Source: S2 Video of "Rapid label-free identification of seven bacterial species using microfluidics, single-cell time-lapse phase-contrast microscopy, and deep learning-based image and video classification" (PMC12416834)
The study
The authors film live bacteria of seven species in the narrow traps of a microfluidic chip (a "mother machine") supplied with growth medium, and train neural networks to identify the species from phase-contrast images or time-lapses alone. They also test how image resolution affects this.

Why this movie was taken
It is one of seven movies, one per species, illustrating the downsampling used in the resolution experiments. The species is E. coli (strain K12 MG1655), with no antibiotic treatment described. Every column is the same single trap, shown side by side at 28 resolutions; the number above each column is its image width in pixels, from 52 (original) to 3, downsampled by the Lánczos method. The image is label-free phase contrast; the Viridis colours only display grey level and are not a fluorescent marker. Traps are about 1.5 µm wide, hold a single column of cells, and have a physical stop at the top. Dataset images were taken every 2 min for about an hour; this file has 35 frames. No clock or scale bar is printed.

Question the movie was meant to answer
What do the bacteria in one trap do over time, and how much of it remains visible as resolution is reduced?

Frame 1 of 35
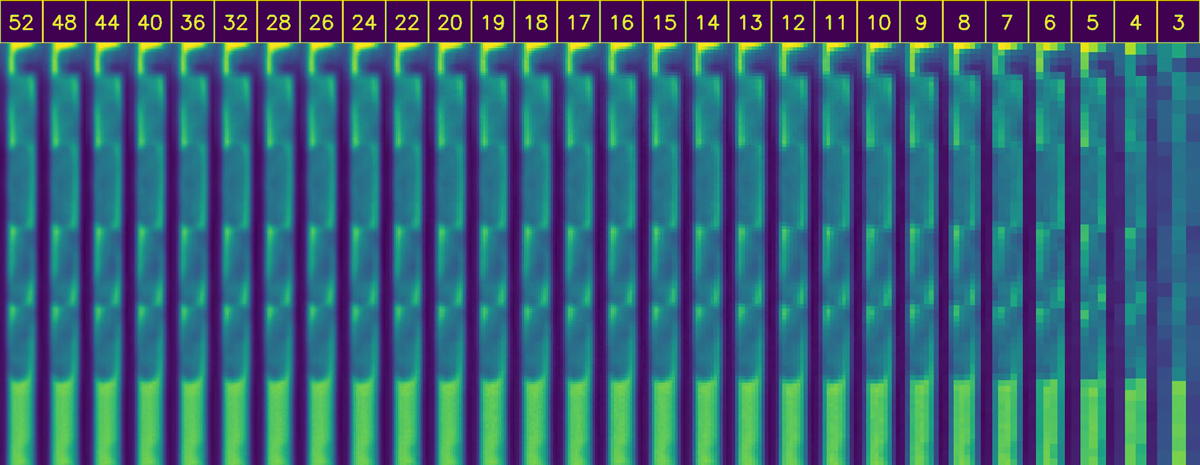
The system is a single file of E. coli K12 MG1655 growing in a trap barely wider than one cell. Each rod takes up nutrients diffusing in from the medium, elongates by inserting new peptidoglycan along its side wall while its poles stay largely inert, and in other work divides at mid-cell when an FtsZ ring directs septum formation. Because the far end is blocked, growth anywhere in the file should push the cells below it toward the open end. The movie tests how much of this growth, division and displacement, along with the cell shape that could identify the species, survives when the same trap is sampled ever more coarsely.

At the start, about four cells of similar length fill the trap from the stop downward, and cell-free medium occupies the rest. The cells' dense cytoplasm delays light, so they appear darker than the medium in phase contrast. Brighter medium wedges mark where neighbouring poles meet, and they alternate sides because the rods, slightly narrower than the trap, lean against opposite walls. No cell shows a clear mid-cell constriction, so none is evidently about to separate. The cell-medium front persists even at the coarsest sampling, whereas the cell-cell junctions become unreliable at a few pixels' width.

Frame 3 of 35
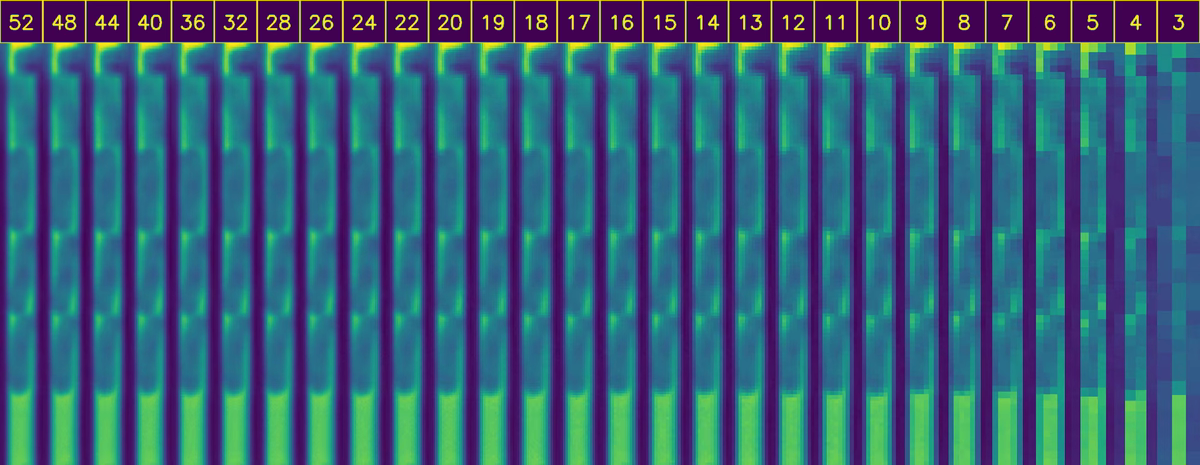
All four cells are elongating, and with the inner end blocked, their combined growth pushes the file toward the open end. The junction nearest the stop barely moves, each later junction moves further, and the outermost pole advances most, with a second step nearly twice the first. Drift would shift every cell equally, along with the stop, so this graded displacement shows growth spread along the file. Underneath, turgor-stretched side walls are probably being extended by new peptidoglycan as the cells add cytoplasm.

The file lengthens by about 4%. If frames are 2 min apart, that suggests a mass-doubling time of roughly an hour, though two unequal intervals give only a crude estimate. No cell divides or shows a convincing constriction, and the medium wedges between poles stay on the same sides, so no rod has swung across the trap. The thin strips of medium beside the first and second cells dim slightly, which probably means those rods are tilting a little less. At 3 pixels wide, the front holds still and then jumps, so smooth growth becomes a discrete step.

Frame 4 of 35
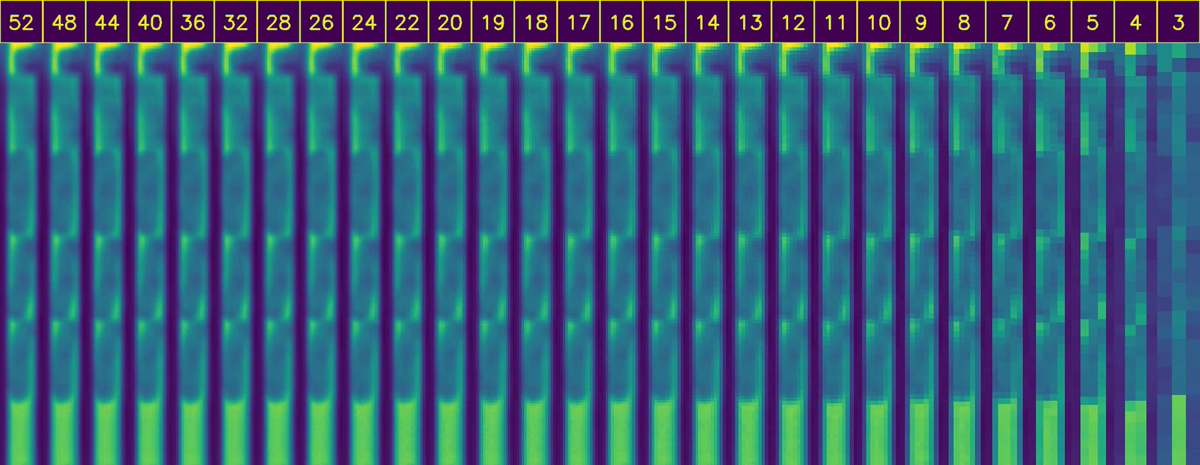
The file keeps elongating at about the same pace, so all four cells are probably in steady growth rather than adjusting to the trap. The junction nearest the stop barely moves, the next two shift progressively further, and the outermost pole advances most, adding about another 2% to the file. That repeats the earlier per-frame step and supports a doubling time near an hour, if frames are 2 min apart. Each cell adds only a little length but is also carried by everything growing behind it.

No cell divides or pinches. The third cell keeps a faint darker patch near its middle and another near its inner pole in both frames. These could be ribosome-rich cytoplasm beside less dense nucleoids, but phase halos or cell thickness could also produce them, so they do not establish that the chromosomes have separated. At 3 pixels wide, the front does not move, so this growth is lost.

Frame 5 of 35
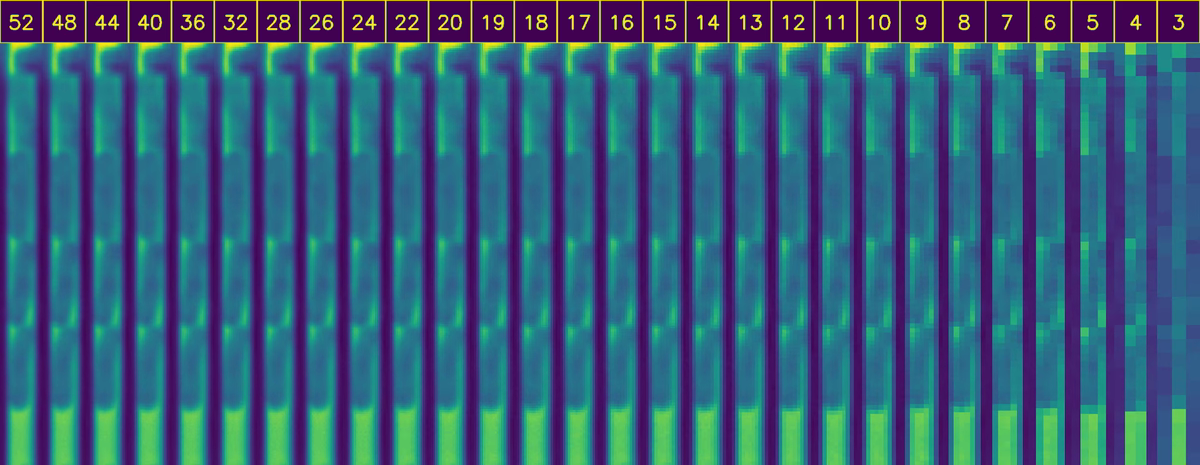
All four cells are still growing in one file, and the outermost pole advances another 2.4% of the file's length, matching the previous step. That still fits a doubling time near an hour if frames are 2 min apart. The junction nearest the stop hardly moves while the later ones shift progressively further, so the push still comes from elongation along the file rather than drift.

The strip of medium along one side of the second cell keeps fading, as it has since the start, so this rod is probably swinging gradually toward that wall. The wedge beside the third cell's inner pole has not closed, so the file has not yet realigned as a whole.

The faint darker patches near the middle of the second and third cells move outward with their cells. They therefore probably belong to the cells, such as denser cytoplasm between nucleoids, rather than to fixed trap optics. No side wall pinches beside them, so septation is not evident, and the medium wedges keep their sides.

At 3 pixels wide, the front jumps after holding still, releasing accumulated growth as one step.

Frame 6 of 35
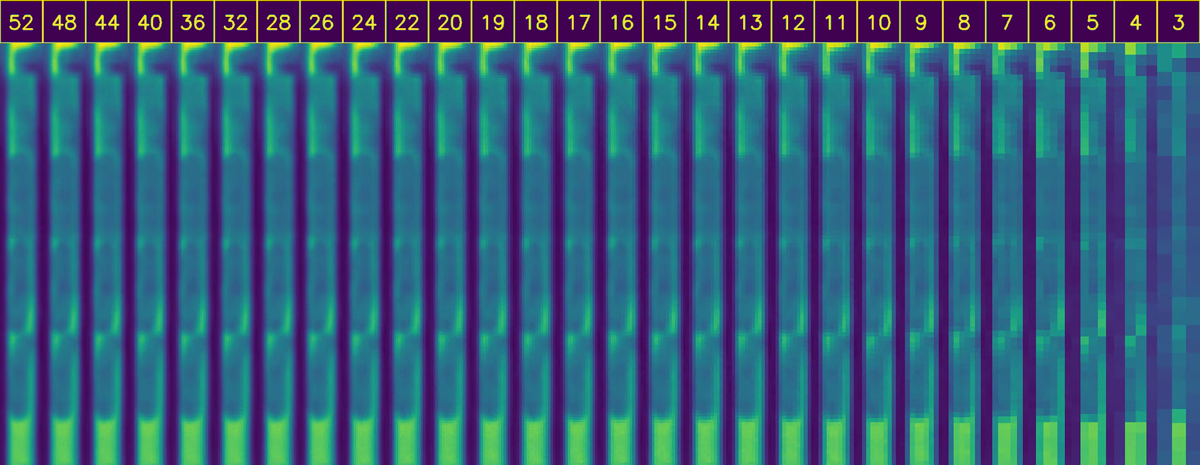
The third cell has shifted sideways as the file keeps growing. In the previous frame its inner end stood off one wall, leaving a long wedge of medium at its junction with the second cell. That wedge has now collapsed to a small spot, while a thin brighter strip lines the cell's opposite side. The inner pole has probably moved against the wall it stood off, perhaps pushed by growing neighbours. The strip beside the second cell, fading since the start, is now almost gone, so the two rods on either side of this junction are coming into line together.

The outermost pole advances roughly 3% of the file's length, but the junction between the second and third cells scarcely moves while the next one clearly shifts. The third cell therefore appears to lengthen more than steady growth would explain, so changed pole contact or tilt probably contributes. The patches persist without a pinch, and no cell divides.

At 3 pixels wide, the front stays put and the realignment is lost.

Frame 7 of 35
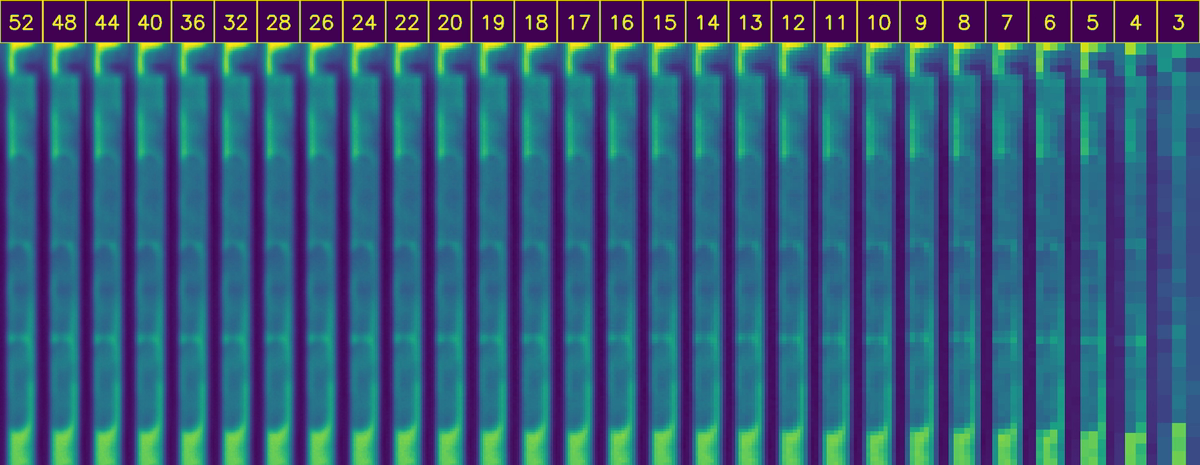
The third and fourth cells have swung into line as the file keeps growing. In the previous frame they leaned on opposite walls, leaving staggered pockets of medium on either side of their poles. Those pockets have now collapsed into one thin straight band, and a single strip of medium runs along the same side of both cells, so they now probably share a wall. At the junction with the second cell, the remaining medium has switched sides, which suggests that the third cell's inner end shifted too. Growth pressure from behind probably helped tip the rods, because little besides pole contact holds them at an angle.

The outermost pole advances roughly 3% of the file's length, but lining up tilted rods also extends the file, so not all of this is growth. The third cell's mid-cell patch is clearer and moves outward with it, without a pinch in the side walls. No cell has divided.

At 3 pixels wide, the front jumps again, but the realignment is lost.

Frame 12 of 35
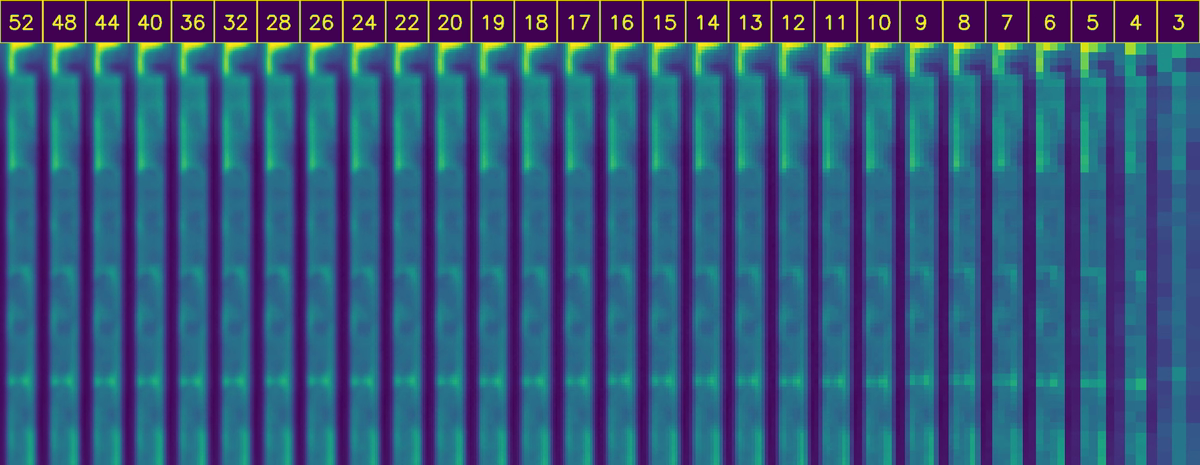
The three inner cells keep elongating, and their combined growth pushes the fourth cell's outer pole to the edge of view at frame 10 and out of it by the next. The junction between the third and fourth cells then becomes the best gauge: its steps rise gently, as expected when a longer file adds more per interval, and the stretch behind it lengthens by roughly 16% in five intervals. At 2 min each, that gives a doubling time nearer 45 min, so my estimate of an hour now looks long. Measured between pole tips, all three cells lengthen by about the same fraction, so they are probably in similar steady growth.

The third cell gains a brighter spot against one wall near its middle, beside the persistent dark patch, and the second cell gains a fainter one. These may be early envelope furrows, but neither has a clear partner on the opposite wall, so a bend or tilt is equally plausible. No new boundary crosses either cell.

The medium between the third and fourth cells brightens at both corners, as expected when two rounded poles meet nearly squarely. A trace of this junction survives even at 4 pixels wide, whereas the possible furrows do not.

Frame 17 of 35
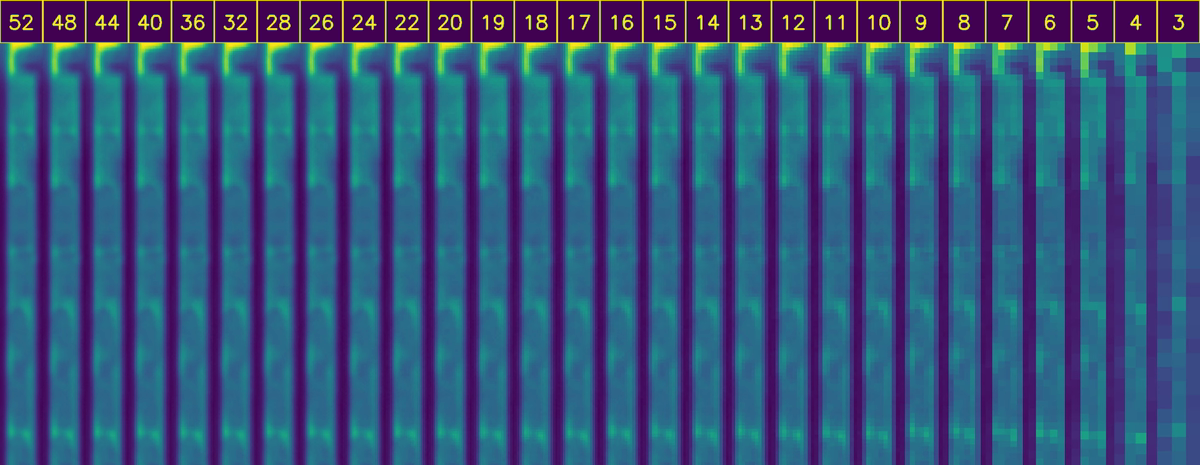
The first and second cells now appear to be starting to divide. Each carries a faint transverse band of brighter signal at its middle, with a spot at both walls, as expected when the envelope folds inward all round and medium fills the furrow. The first cell's pair of spots emerges from about frame 15. In the second cell, the earlier one-sided spot sharpens to frame 14, dips, then brightens again as a partner grows on the opposite wall, supporting my earlier furrow reading there. In other work with E. coli, a rise in mid-cell phase signal marked the onset of constriction and coincided with the arrival of FtsN, a late division protein, well after the FtsZ ring had formed (PMC9426451). Neither band yet matches an established pole-to-pole junction, so separation is not shown. The third cell's spot remains mostly one-sided and slightly off-centre, so it stays ambiguous.

Growth continues meanwhile: the three inner cells together lengthen by roughly 17%, again fitting a doubling time near 45 min at 2 min per frame. The medium strip beside the first cell dims, probably because the rod shifts or straightens against its wall.

At 3–4 pixels wide, the new mid-cell bands cannot be read reliably.

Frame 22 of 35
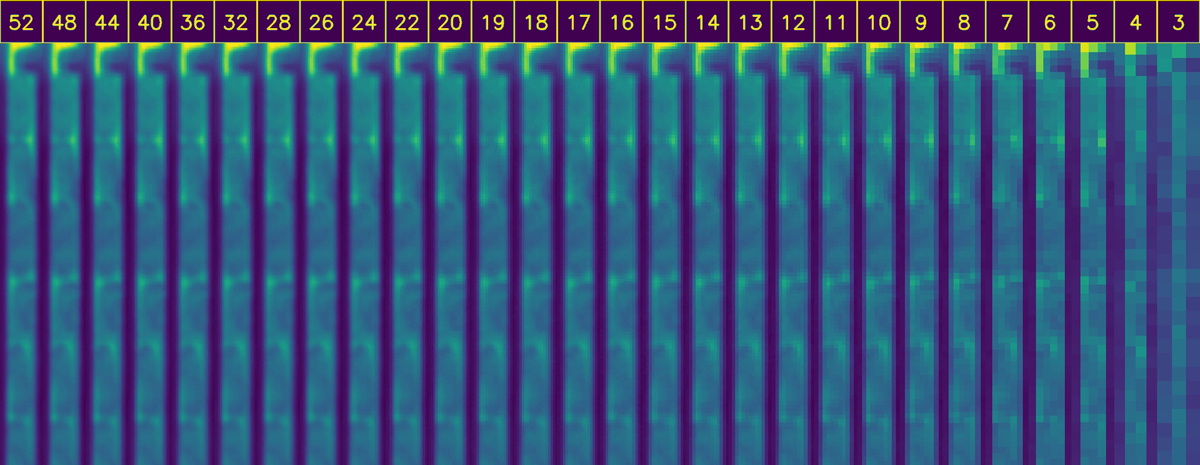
The first two cells are probably close to completing division. The second cell's mid-cell band strengthens by frame 19 and now crosses the rod about as clearly as its junction with the third cell, as expected when septal wall is being remodelled into two new poles. The first cell's furrow changes later: over the last two frames it brightens sharply against one wall. Its halves have probably tilted about the deepening constriction, opening a wedge of medium. Phase contrast cannot show whether cytoplasm or envelope is still shared, so I would not date separation.

Growth continues through septation. The first two cells together lengthen by about 16%, again a doubling time near 45–50 min at 2 min per frame, and the third–fourth junction leaves view around frame 20. A faint band now lies near the third cell's expected middle; the earlier off-centre spot may not have been the same furrow.

The first cell's wedge survives at 5 pixels wide, whereas at 3 neither division site is reliable.

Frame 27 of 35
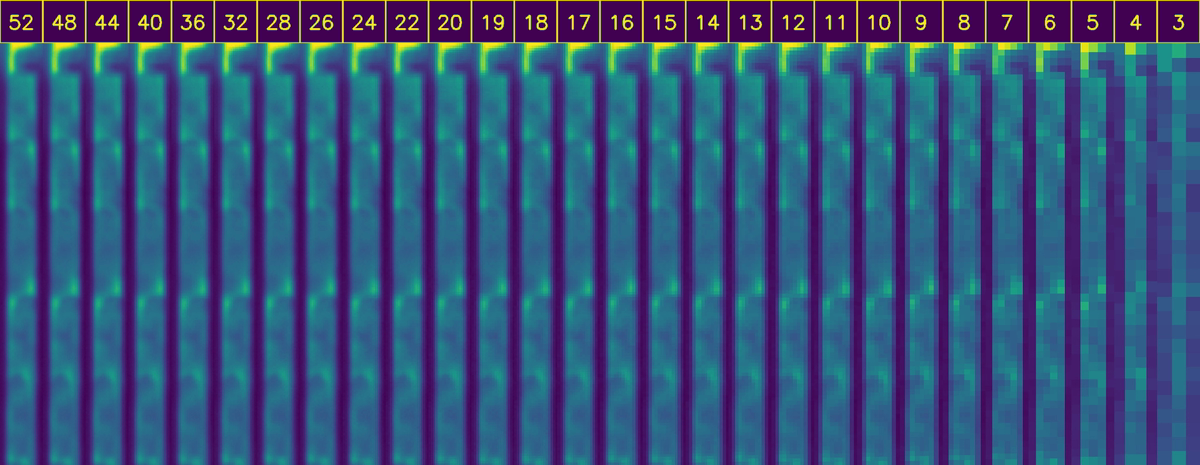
Both inner cells have probably now divided, and their daughters are sliding out of line. In the first cell, the single wedge dims at the next frame and a second pocket of medium appears on the opposite wall, slightly nearer the stop. In that same step the file moves back toward the stop, most at the first cell's outer junction and less further out, while the stop stays put. The first cell's daughters have therefore probably slipped past each other or tilted, shortening the pair by about 7% and letting their neighbours follow inward. In the second cell, the straight mid-cell band tilts over the next few frames into an oblique junction with staggered pockets. Newly made poles that can shift against opposite walls would produce this; a last thread of shared envelope cannot be ruled out.

The first two cells' lineages together lengthen by only about 11%, against 16% before. The setback lies in that one inward step: over the four intervals after it they gain 12–13%, again a doubling time near 45–47 min at 2 min per frame. The shortfall is therefore geometric, with no sign that biosynthesis slowed. The third cell's band sharpens across the rod and moves outward with it to the edge of view, supporting a later furrow there, though its separation is not shown.

The second cell's staggered pockets remain readable at 5 pixels wide, but not reliably at 3–4.

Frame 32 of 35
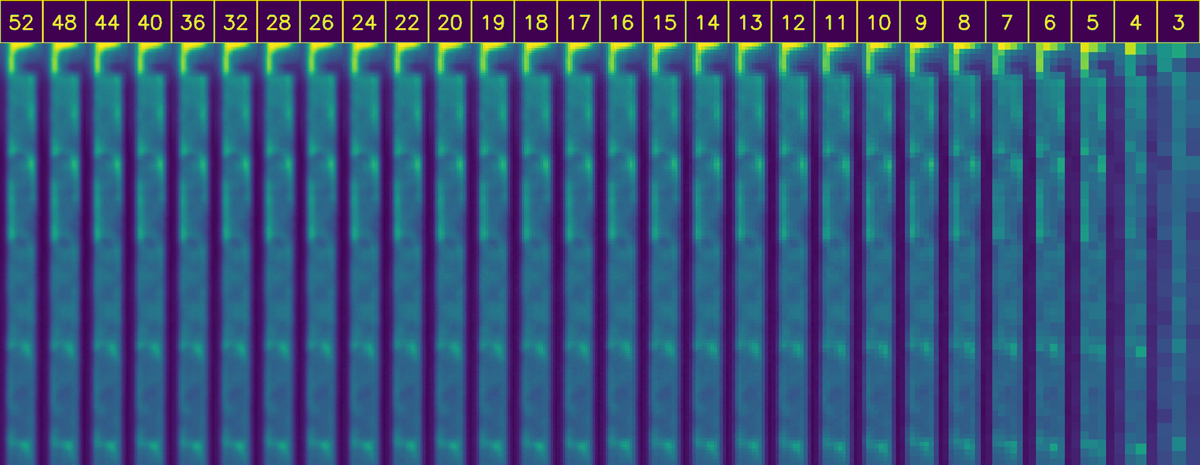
The second cell's daughters have swung back into line, and the pressure of continuing growth probably helped. Their oblique junction, still tilted at frame 28, becomes a straight band across the trap at frame 29. The outer daughter's far junction, one-sided until frame 27, also squares up over the same two steps, so this daughter is straightening at both ends. The file moves outward unusually far in both steps, as expected when overlapping poles move end to end, and then advances more evenly. This easy swivelling strengthens the case that these daughters have separated.

The first two lineages lengthen by about 24%, against 11% before. Averaged over both intervals, that gives a doubling time near 43–45 min at 2 min per frame, so the excess mostly returns what tilting and overlap had hidden. The first cell's daughters remain staggered: medium lines opposite sides of the two rods, so they probably lean on opposite walls. The inner daughter's new one-sided spot fits this tilt better than a furrow so soon after division.

The third cell's band leaves view, so its separation stays unresolved. At 4 pixels wide, the straightened junction survives as a bright pixel, but its geometry does not.

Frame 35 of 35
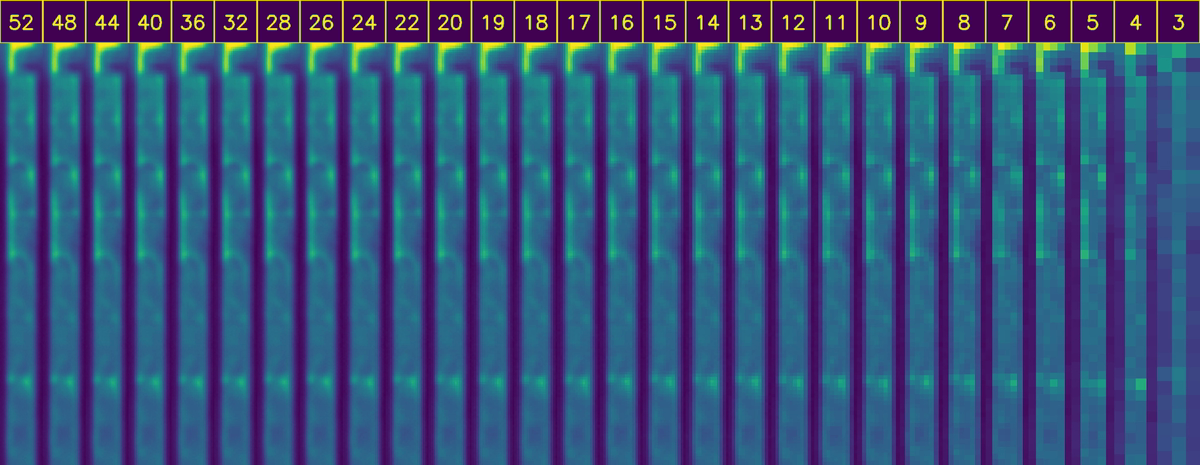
The daughters keep growing and push the file outward, so the second lineage's outer end leaves view around frame 33. The first cell's two daughters together lengthen by about 12%, and the second cell's inner daughter by a similar 13–14%, in fairly even steps. At 2 min per frame that is a doubling time nearer 35–40 min than the earlier 45, but three intervals and tilted poles make any real quickening uncertain. The two lineages show no clear difference in growth.

Beside the first cell's outer daughter, a spot sharpens against each wall near mid-cell, and a faint band joins them by the last frame. That is the paired pattern the mother showed about 40 min earlier, so an early furrow is probable. Its inner daughter keeps a spot near its own middle on one wall, without a clear partner, so bending or tilt remains as likely there. The second cell's inner daughter also gains a faint one-sided spot near its middle. No new separation is shown.

The straight sister junction still advances as a bright pixel at 4 pixels wide; the possible furrows cannot be trusted there.

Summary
E. coli rods take up nutrients, elongate along their side walls and divide at mid-cell. Because one trap end is blocked, their combined growth pushes the file outward. Times assume 2 min per frame.

Four cells start in the trap. Graded displacement, least near the stop and greatest at the outermost pole, shows growth rather than drift. The second cell straightens gradually over frames 1–6, the third and fourth swing into line at frames 6–7 (10–12 min), and the fourth cell's outer pole leaves view just after frame 10 (18 min). Paired mid-cell bands, probably division furrows, emerge in the first two cells from about frame 15, are clear by frame 17 (32 min) and deepen by frame 22 (42 min); the third cell's band is paired only by about frame 22. At frame 23 (44 min) the first cell's halves slip and the file steps back toward the stop. By frame 27 (52 min) both cells have probably separated; the second cell's daughters realign over frames 28–29 (54–56 min). The third cell's separation stays unresolved. From frame 7 on, lengths double about every 45 min, and by frame 35 (68 min) the daughters are still growing, with a probable new furrow in one.

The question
Partly. The cells grow, probably divide twice, swivel and push one another out. Growth is clear from frames 1–12; division is inferred from frames 17–29, because phase contrast cannot date the last shared envelope.

Fine columns preserve furrows and pole tilt. At 5 pixels wide, strong pockets of medium survive (frames 22 and 27). At 4, a bright junction can still be followed (frames 12 and 35), but its geometry is lost. At 3, the front's displacement remains only as jumps (frames 1–7), and division cannot be read reliably. These limits are my judgement of one trap. The movie cannot show what a network could extract, or whether species remain distinguishable.

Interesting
1. The first two cells furrow within a frame or two of each other, while the third gains its paired band about 10 min later although it is the longest of the three. A simple length threshold would not predict that order. Shared birth times in the first two could explain it, or tilt hiding length and early furrows. Confidence is moderate for the order, low for the cause. Tracking from earlier births with labelled FtsZ and a membrane label would test this.

2. At frame 23 the first cell's pair shortens by about 7% in one interval and its neighbours follow it inward, then all grow on at the earlier rate. This probably reflects newly separated daughters slipping past each other; tilt before full separation could do the same. Confidence is moderate. A membrane label with faster, three-dimensional imaging would separate these.

3. By frame 35 the first cell's outer daughter carries spots on both walls and a faint band, about 40 min (close to one doubling) after its mother's band emerged, while the inner daughter's spot is one-sided. I favour an early furrow in the outer daughter and tilt in the inner, with low confidence. Longer filming with FtsZ and membrane labels would decide.

